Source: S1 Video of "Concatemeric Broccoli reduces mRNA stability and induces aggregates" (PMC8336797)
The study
The authors build tandem arrays of the RNA aptamer Broccoli, with 4 to 128 dye-binding sites, place them behind the mCherry coding sequence in one mRNA, and test how they behave in mammalian cells and as a tool for imaging RNA.

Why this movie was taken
It is part of testing imaging conditions for Broccoli in living cells. Human 293T cells were transfected with the mCherry 32x Broccoli plasmid; not every cell takes up the plasmid. Green is the 488 nm channel: a DFHBI-type dye (PFP-DFHBI in the live-imaging methods) that is non- or only weakly fluorescent until bound by Broccoli RNA. Cellular autofluorescence can also appear in this channel. mCherry is not visible in the frames seen. Single panel, live spinning disk microscopy, 100x objective, consecutive frames of 100 ms each; 99 frames, no printed clock. No scale bar; the methods give 130 nm per pixel, so a 1024-pixel field would be about 133 µm wide if not rescaled.

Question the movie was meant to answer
How does the green signal in the cells behave over time during consecutive-frame imaging, and is this the same everywhere in the field?

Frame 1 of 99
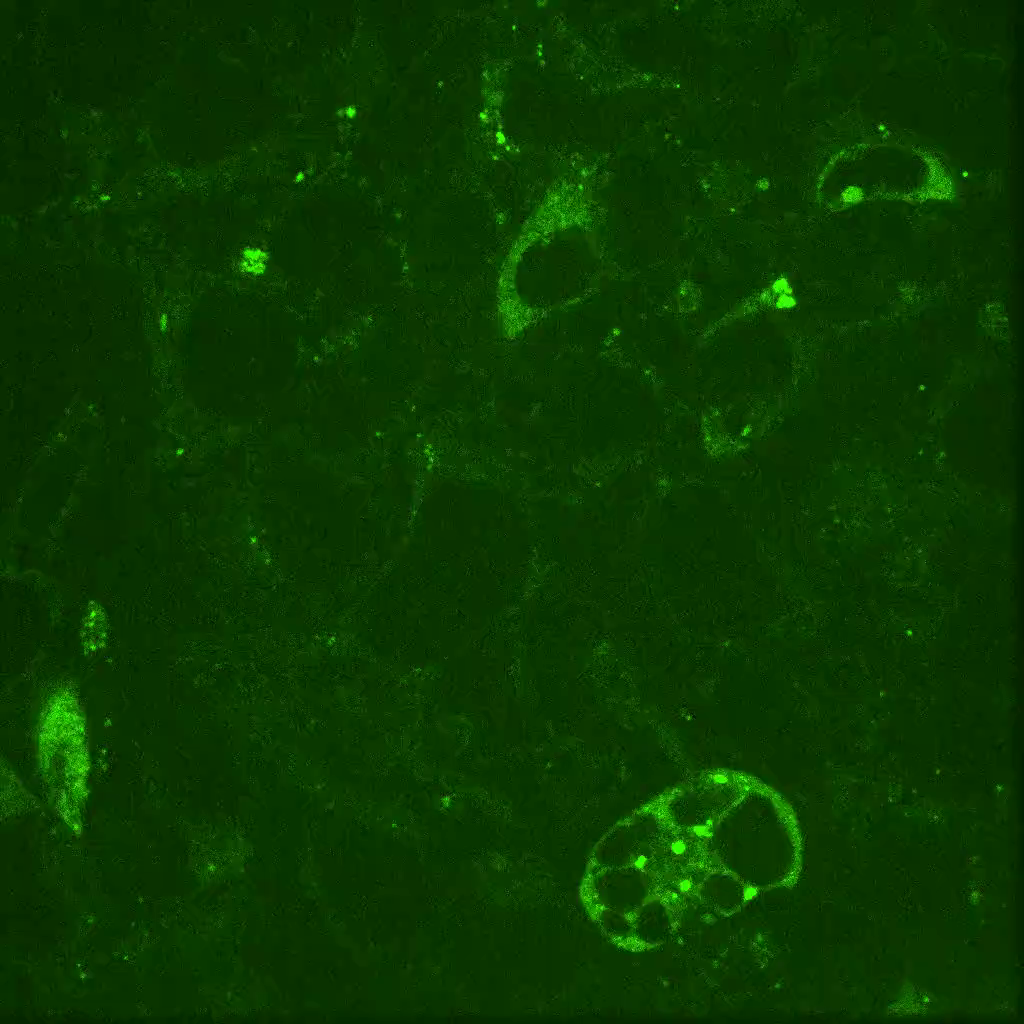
Some of these human 293T cells carry a plasmid whose mRNA encodes mCherry followed by a 32x Broccoli array. The nucleus makes this mRNA and exports it for translation. Each folded aptamer can hold a dye molecule rigidly enough to fluoresce, so diffuse signal could report aptamer-bearing mRNA. In other work, bound DFHBI-type dyes isomerise under light, leave the aptamer and are replaced by fresh dye, so the signal depends on exposure as well as RNA abundance. Rapid consecutive imaging tests how long it lasts.

At this first exposure a few cells have a bright, grainy cytoplasm while most neighbours are barely above background, as patchy transfection would give. One elongated cell in the upper middle has filled cytoplasm around a dark oval, probably its nucleus, which fits mostly exported mRNA. The brightest large cell has its cytoplasm squeezed into a rim and strands between several dark compartments; the largest may be the nucleus and the others vacuoles, perhaps a sign of stress.

Compact bright bodies sit in that cell, but similar granules and clusters also occur in otherwise dim cells. They could be autofluorescent lysosomes, trapped dye or RNA aggregates. With mCherry not shown, one frame cannot separate Broccoli signal from autofluorescence; their behaviour under continued light may help.

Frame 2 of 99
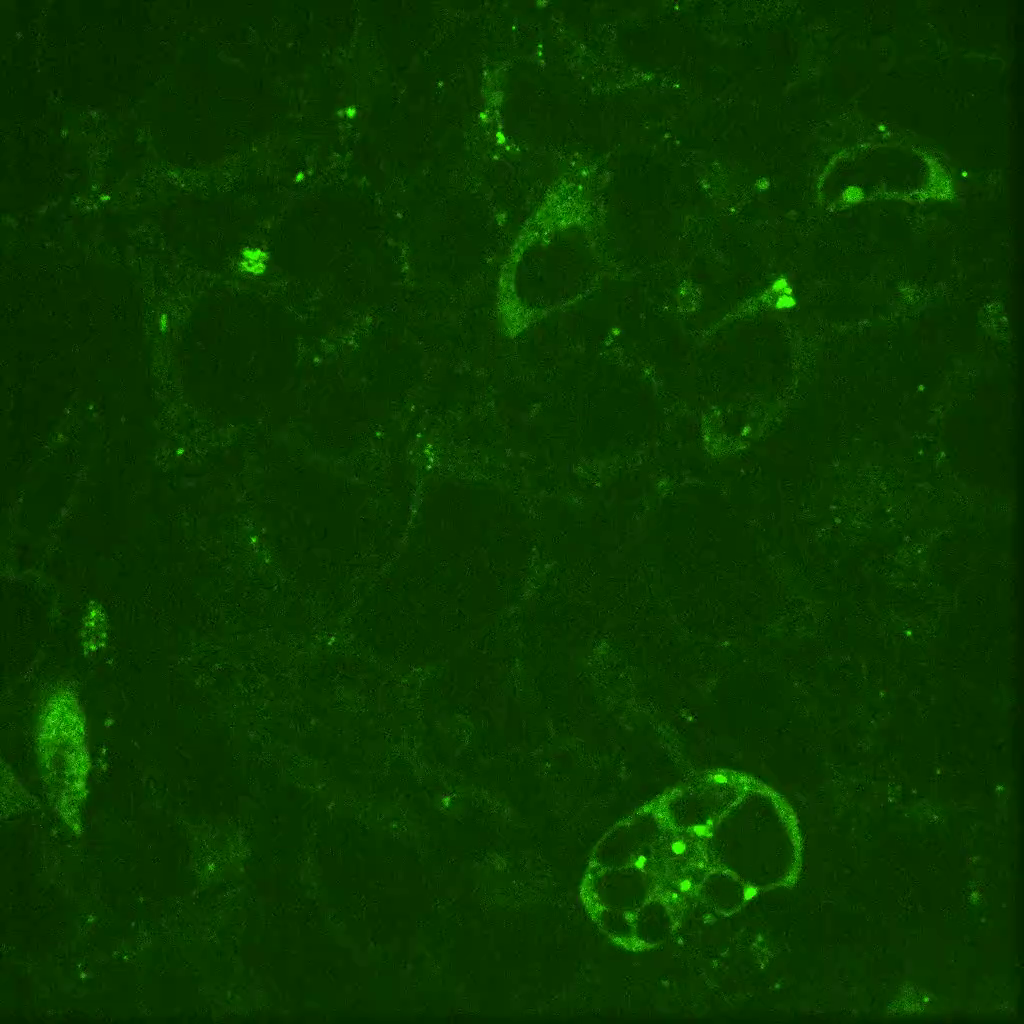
The bright cells lose about a sixth of their diffuse cytoplasmic signal after a single 100 ms exposure. The spindle-shaped, elongated, crescent-shaped and vacuolated cells all drop by a similar fraction, while their shapes and dark interiors stay the same. The mRNA pool could hardly be degraded or exported enough to matter in a tenth of a second, so the loss is more likely photochemical. Light probably isomerises some bound dye, which leaves the aptamer faster than fresh dye replaces it, although bleaching of any fluorophore would look similar.

The compact bodies already differ. The rounded one in the crescent-shaped cell falls with its cytoplasm, and the cluster at the upper right loses nearly a tenth, whereas the largest cluster and the elongated one at the left barely change. The latter may contain something more light-stable, such as autofluorescent lysosomal material. The bodies in the vacuolated cell are saturated, so a real loss there would be hidden. One step alone could still be flicker; a continued decline would settle it.

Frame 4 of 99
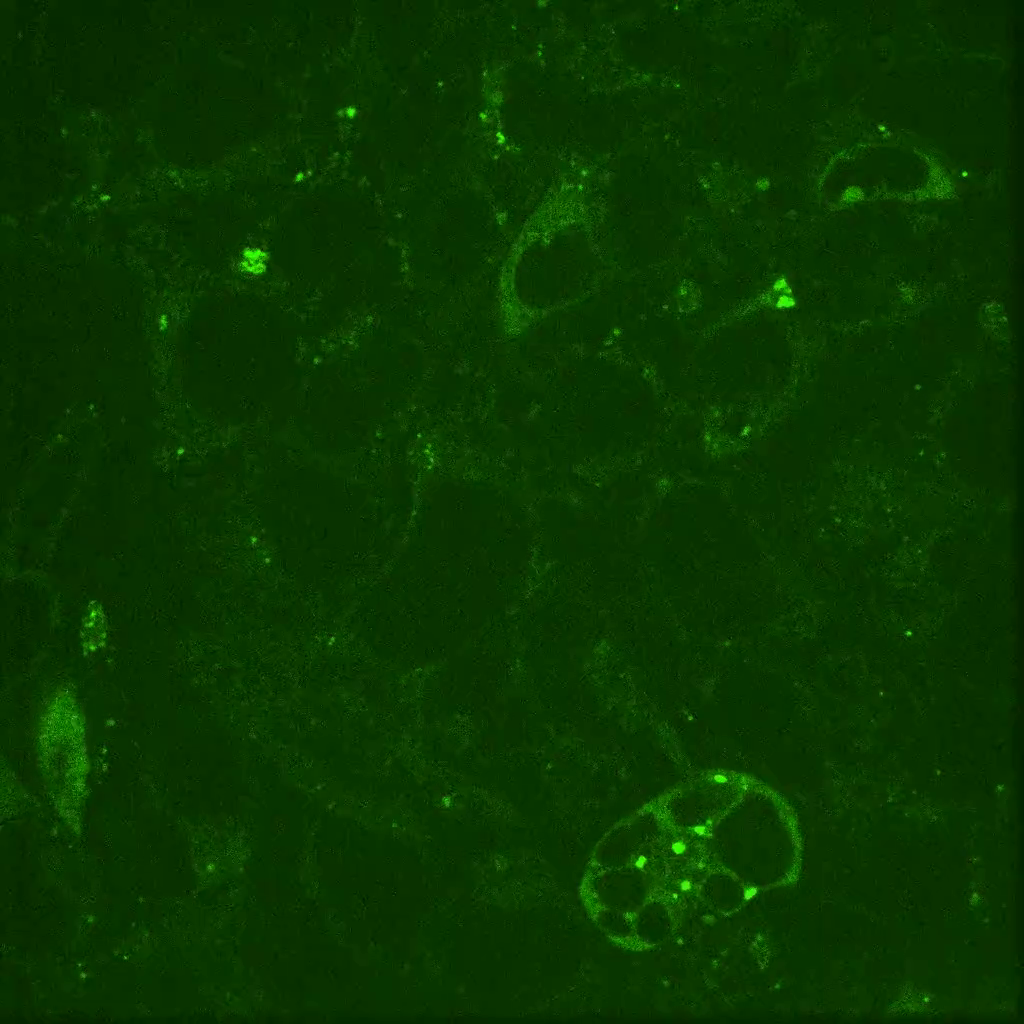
The bright cells keep losing diffuse cytoplasmic fluorescence, so the decline is now a trend: by 0.3 s little more than half of the starting signal is left. The elongated, spindle-shaped and crescent-shaped cells and the vacuolated cell's rim and strands all fall by nearly the same fraction, as expected if light acts on one kind of complex everywhere, whatever the RNA load of the cell.

Several granules beside them stay sharp and bright, which argues against focus drift or a falling lamp. The dark compartments do not brighten, so the signal is not visibly moving into them. The mRNA probably stays in place while its aptamers lose fluorescent dye faster than fresh dye rebinds; ordinary bleaching remains possible.

Compact bodies are not all alike. The rounded one inside the crescent-shaped cell fades exactly with its cytoplasm, and the cluster at the upper right is down by over a quarter, along with the thin arm of cytoplasm that leads to it. Both may hold the same light-sensitive dye, perhaps as RNA-rich inclusions. The largest cluster persists, as autofluorescent lysosomal material might.

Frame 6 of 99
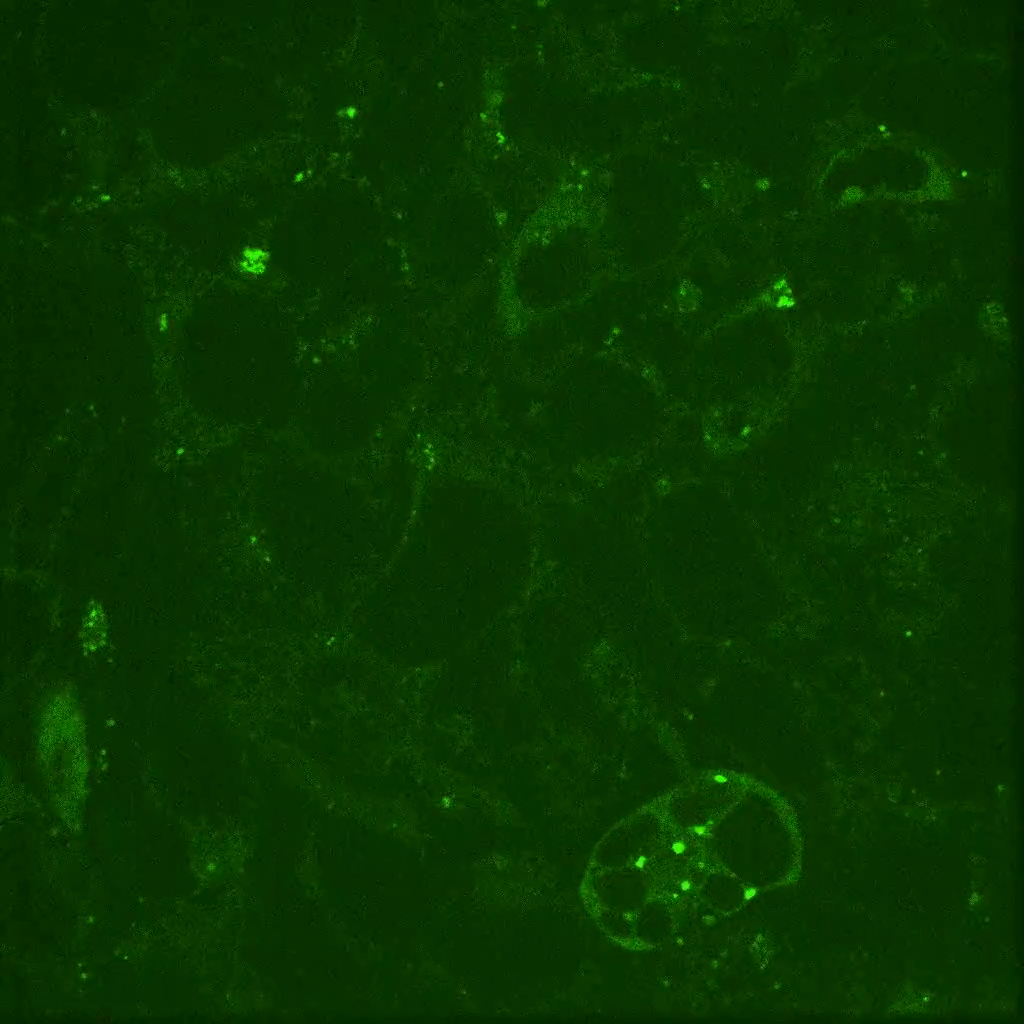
The bright cells go on losing diffuse signal, and half a second into imaging all of them are near 40% of their starting level; the elongated cell's cytoplasm is approaching the faint haze of its neighbours. Outlines and dark interiors remain recognisable, so the cytoplasm has not visibly rearranged; most likely the RNA is still there but fewer aptamers hold a fluorescent dye. The crescent-shaped cell and its rounded inclusion dim together again. The spindle-shaped cell stays brighter than the elongated one only because it started with more signal: the fraction lost is the same.

The faint haze in most dim cells shows no comparable fall. This selectivity supports light-driven dye loss from Broccoli in the bright cells, over a steadier background probably made of autofluorescence and unbound dye. The cluster at the upper right is now close to half of its starting brightness, so its cell probably expresses some Broccoli too. The largest cluster and the elongated one at the left lose far less. The bodies in the vacuolated cell still look bright, but they remain partly saturated, so their true loss cannot yet be read.

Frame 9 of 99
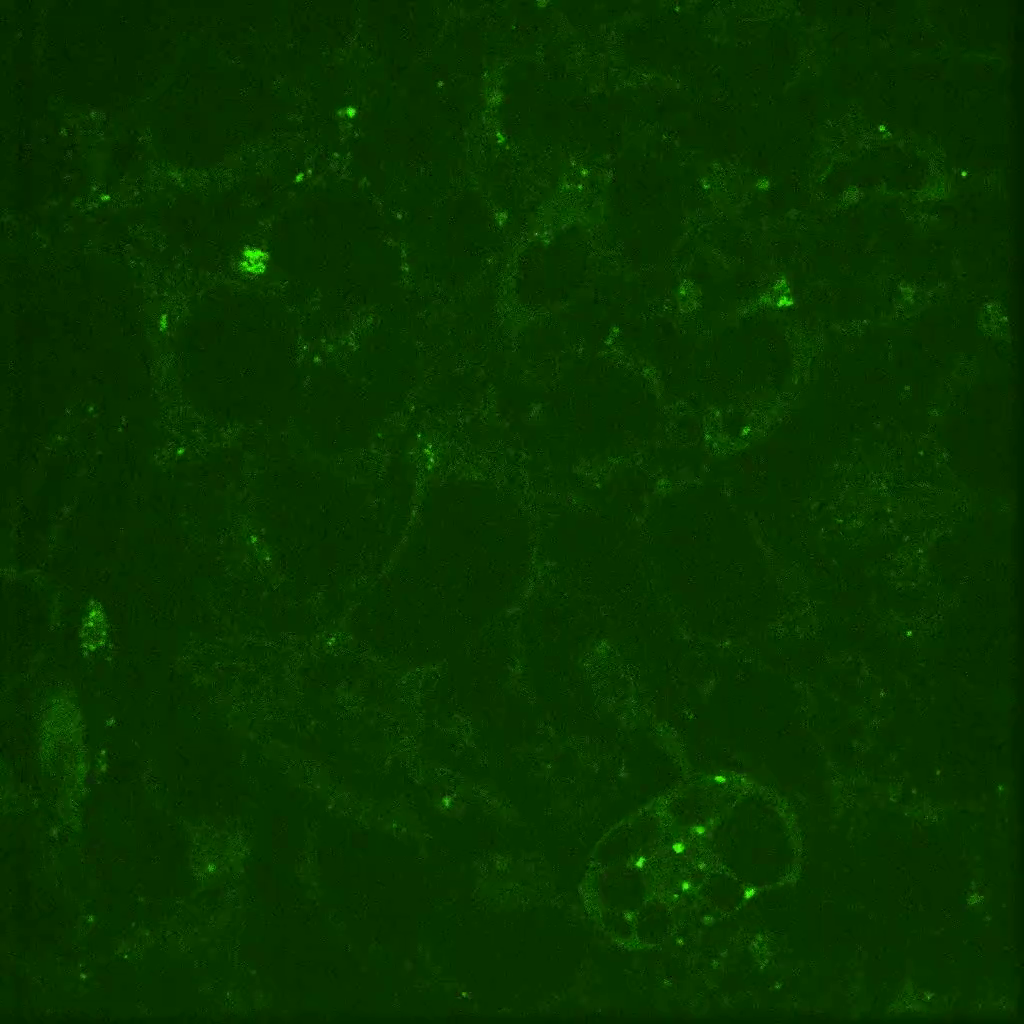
The diffuse signal is now running out in all the bright cells together: by 0.8 s only about a fifth to a quarter of it remains, after falling by half in roughly 0.4 s. The vacuolated cell's rim and strands are a weak outline, and the spindle-shaped cell is sinking toward the haze of its neighbours. The crescent's rounded inclusion has fallen in step with its cytoplasm, strengthening the case that both hold the same light-sensitive dye. A shared, gradual fall is expected if unbroken exposure keeps converting bound dye faster than aptamers can rebind fresh dye. A dark pause would test this: recovery would favour dye exchange, lasting loss permanent bleaching.

The compact bodies in the vacuolated cell now drop below saturation and look slightly smaller and dimmer, so saturation has hidden early loss and they may hold Broccoli-bound dye as well. The cluster at the upper right is down to about 40%. The largest cluster has lost only about a tenth, which still suits autofluorescent lysosomes.

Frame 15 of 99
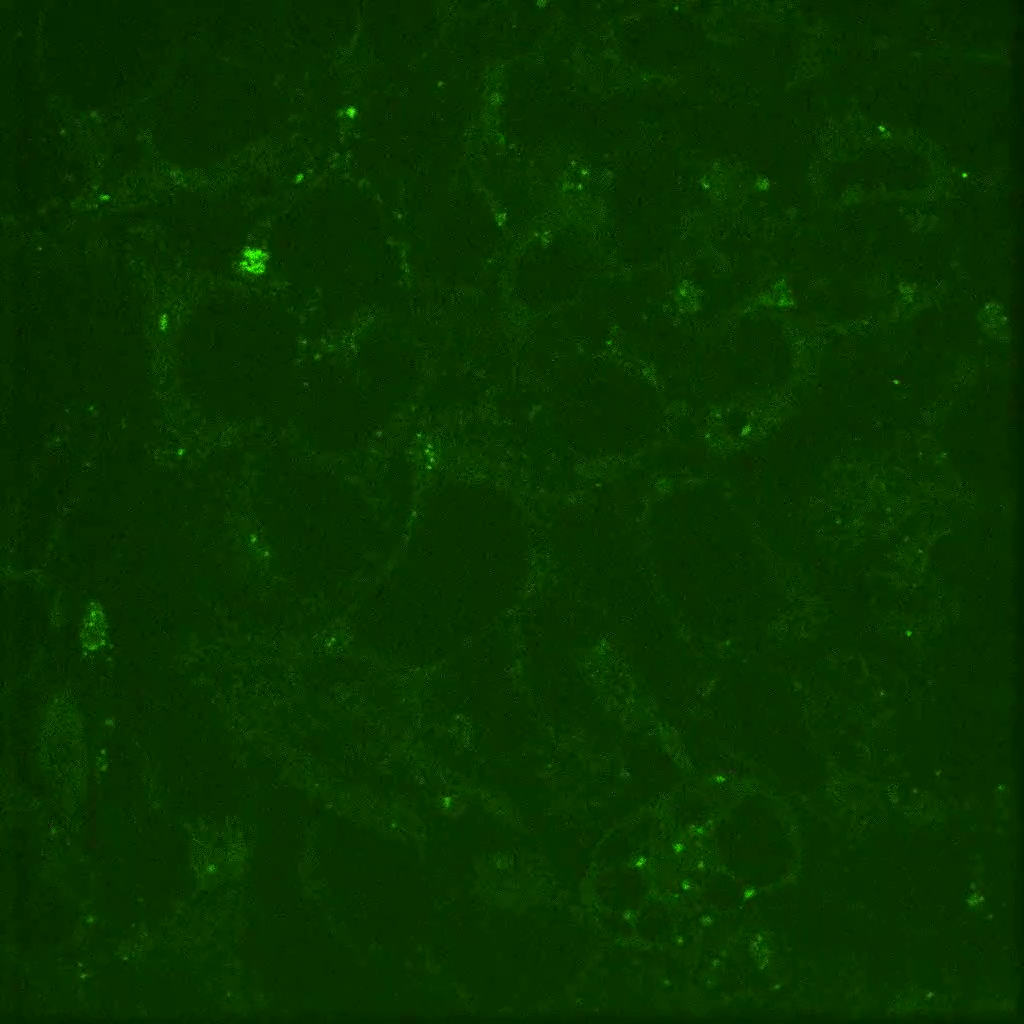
By 1.4 s of unbroken exposure, the Broccoli-like signal in the transfected cells has nearly sunk into the general haze, with about an eighth of its starting level left. The vacuolated cell's rim and strands leave only a faint outline, and the spindle-shaped cell is now hardly brighter than its neighbours. Dye exchange may still be relighting some aptamers, but any such steady signal is too small to distinguish from autofluorescence and unbound dye. The mRNA is probably still there, largely unseen.

The vacuolated cell's compact bodies now shrink and dim clearly, the one on its upper rim most of all. No longer saturated, they halve in about half a second, close to the early pace of the diffuse signal. Much of their apparent delay was therefore probably saturation, and they may be RNA-rich aggregates holding the same dye, although dye-loaded vesicles or bleaching autofluorescence remain possible. The clusters in dim cells differ: the one at the upper right loses its bright core and is down to about a sixth, while the largest, at the upper left, hardly changes over this interval.

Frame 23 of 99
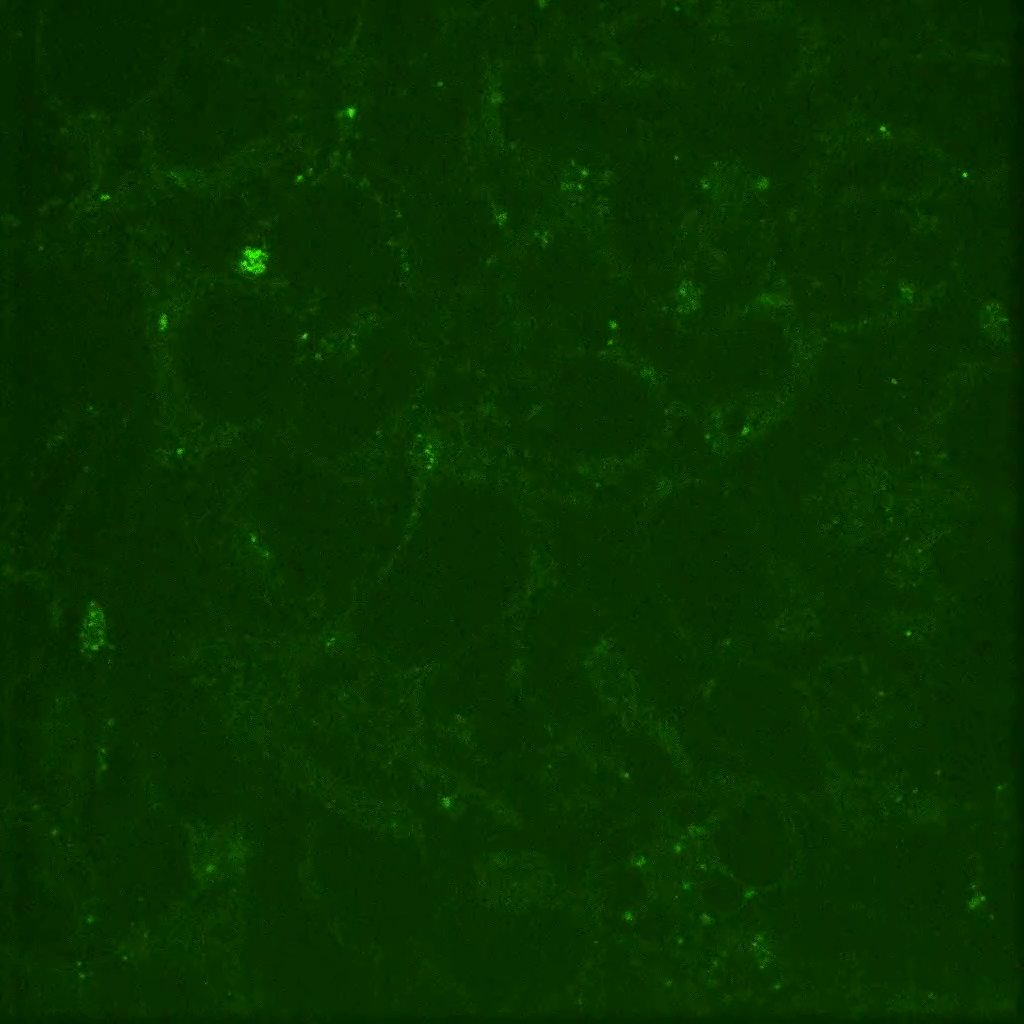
By 2.2 s the vacuolated cell has almost no recognisable Broccoli-like cytoplasmic signal: its rim and strands have thinned into the haze, with only a trace around the largest dark compartment. The spindle-shaped cell no longer stands out, and the crescent-shaped cell's ring is nearly lost. The remaining change is slow, as expected if most bright aptamer–dye complexes are already spent and rebinding adds too little light to see.

The vacuolated cell's compact bodies keep dimming in place; the one on its upper rim is essentially gone while several inside remain. The faint haze also weakens around several dim cells, so autofluorescence probably bleaches slowly too, or some of these cells express a little Broccoli. The largest cluster and the elongated one at the left also decline slowly, now about a sixth and a third below their starting levels, so their emitter is more light-stable but not immune.

One small granule goes the other way: right of centre, beside a dim cell's nucleus, it becomes about three times brighter. Bleaching cannot do that, so a vesicle is probably moving into the thin optical section.

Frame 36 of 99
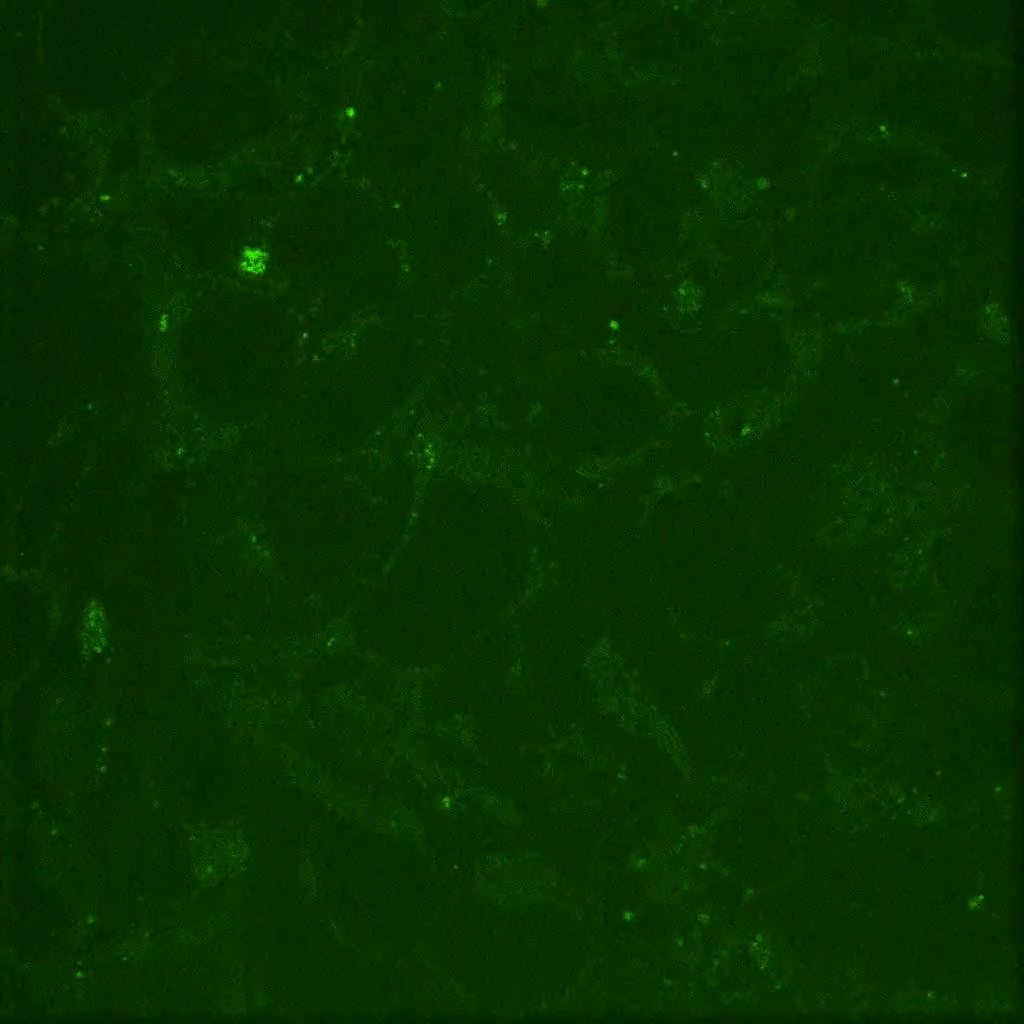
The transfected cells are now near a floor: by 3.5 s the diffuse Broccoli-like signal is below a tenth of its starting level and has little left to lose, and the faint haze around the dark nuclei changes only slightly. The vacuolated cell has lost the last trace of cytoplasm around its largest dark compartment. Any continuing replacement of spent dye on its aptamers does not visibly relight the cell while illumination continues.

The main remaining change is in that cell's compact bodies, which keep dimming gradually in place. Several inside it are now faint, while a few lower ones persist, so they probably began with different dye loads or mix dye with a stabler emitter.

Some small granules in dim cells weaken too. The largest cluster keeps its grainy texture but has lost about a fifth of its brightness since the start, and the elongated cluster at the left about a third, as slowly bleaching lysosomal autofluorescence would. The granule that brightened beside a nucleus right of centre stays bright, so that gain was lasting.

